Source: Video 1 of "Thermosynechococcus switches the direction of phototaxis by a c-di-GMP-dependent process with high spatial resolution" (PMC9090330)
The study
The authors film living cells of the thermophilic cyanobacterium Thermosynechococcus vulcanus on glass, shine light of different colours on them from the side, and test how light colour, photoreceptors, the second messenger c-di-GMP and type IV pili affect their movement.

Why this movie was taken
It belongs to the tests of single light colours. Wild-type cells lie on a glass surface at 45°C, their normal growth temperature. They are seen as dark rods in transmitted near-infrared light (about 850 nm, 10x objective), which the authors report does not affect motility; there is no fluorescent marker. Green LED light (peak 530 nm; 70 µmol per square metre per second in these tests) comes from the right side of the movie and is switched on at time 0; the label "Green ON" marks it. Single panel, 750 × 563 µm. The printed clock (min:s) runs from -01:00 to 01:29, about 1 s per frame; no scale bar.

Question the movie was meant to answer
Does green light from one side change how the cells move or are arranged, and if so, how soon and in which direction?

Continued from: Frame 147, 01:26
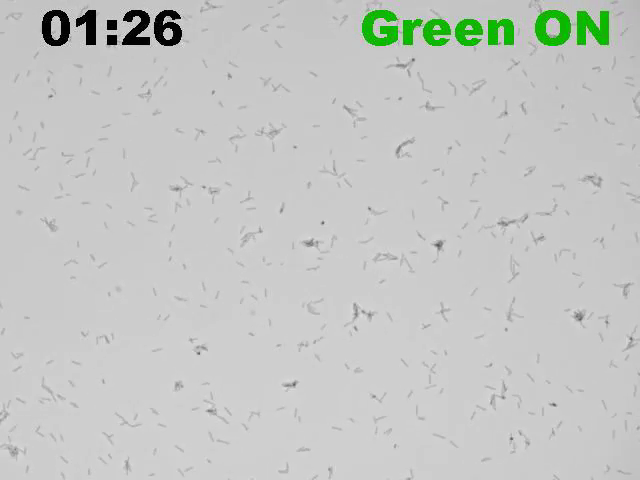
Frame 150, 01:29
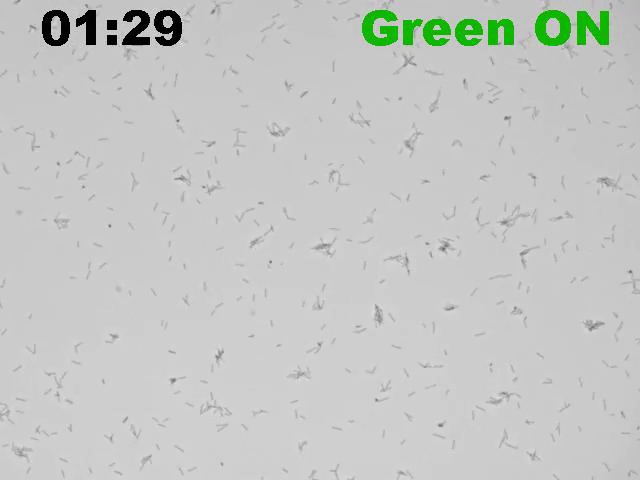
The cells are still crawling toward the lamp as the movie ends, with no sign that the bias is adapting. The tangle right of centre opens into branches with almost no net gain, while a short chain just lamp-ward of it moves about 17 µm and widens the gap between them. Some cells there probably still pull well while the main body is held by anchors or opposed pulls.

Just behind, an elongated group catches a nearly stationary pair and packs against it, again forming an aggregate through unequal speeds. A group below centre gathers into a compact bundle lying across the light axis yet gains about 25 µm, and the central group adds about 17 µm. Far-side groups gain roughly 10–25 µm; fixed specks hold still and single cells remain unaligned.

Overall, both clusters and lone cells show positive phototaxis without common orientation. Clusters average about 2 µm per frame and isolated cells about 1 µm, probably 0.5 and 0.25 µm per second. This movie alone cannot identify the photoreceptor or show c-di-GMP's role.

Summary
Thermosynechococcus vulcanus cells crawl on glass, presumably by extending, attaching and retracting type IV pili; lateral light could bias which pili work. From -01:00 to -00:46 the cells are mostly single, point every way and move without net drift. "Green ON" appears at -00:45. Companion movies with the same layout show the label on the same frame at 00:00 and 4 s per frame, so this clock probably runs four times slow and the label marks time zero.

Within one to four frames of the label, cells clump and most upright ones tip flat. The share of cells in groups rises from about 7% to a third by -00:38 and then holds. Lamp-ward movement begins at about -00:39 to -00:37, across the field, and strengthens until about 00:14. It persists to 01:29 without decay, although individual groups stall, slip back, stretch or split. Groups exchange cells, and faster ones sometimes catch slower ones (00:27, 00:34, 01:29). Isolated cells drift lamp-ward too, while staying unaligned; fixed specks hold still. Each cell probably carries its own directional pilus bias, while reversible contacts and anchors determine how well a group's pulls add up.

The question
Yes. Under green light from one side, cells move toward the lamp: positive phototaxis. Before the label isolated cells drift -0.1 ± 0.1 µm per frame; late in the movie they drift 1.0 ± 0.1 µm toward the lamp, and clusters about 2 µm (probably 0.25 and 0.5 µm per second). Arrangement also changes, from scattered cells to reversible clusters without common orientation.

Clumping follows the label within one to four frames (about 4–16 s if frames are 4 s apart) and directed movement within six to eight (about 25–30 s). The 4-s spacing is inferred from the companion movies.

This movie has no lamp-off phase, but the authors' on–off movie does: drift appears in both green phases and vanishes in both dark ones. Their pilB mutant neither drifts nor clumps under green light. Together these support green light as the cause and a need for the pilus machinery.

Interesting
1. Cells approach the lamp without turning toward it. Groups advance even when elongated across the light axis (01:26, 01:29), and isolated cells lying across it drift about as fast as those along it from -00:06 on. Sideways movement using pili from both poles is reported in this species (PMC12288463). I am confident of the drift, less so of the mechanism here. Test: image labelled pili on isolated cells while rotating the lamp.

2. Clumping precedes direction. In the on–off movie it also rises quickly at each green onset and relaxes in the dark. Green light probably increases pilus activity or grip before any bias is set up. A c-di-GMP rise is unlikely, since green light promotes its breakdown (PMC5871770). The order is clear, its cause uncertain. Test: measure contact lifetimes and pilus number in the first 30 s of overhead and lateral light, with a c-di-GMP reporter.

3. Groups stall and restart abruptly, as below centre at 00:18–00:34, whatever their compactness. This suggests a tug-of-war among pili or temporary anchoring. Stalls are clear; the mechanism is a guess. Test: combine traction-force imaging with pilus labelling, and compare motor-ATPase mutants.

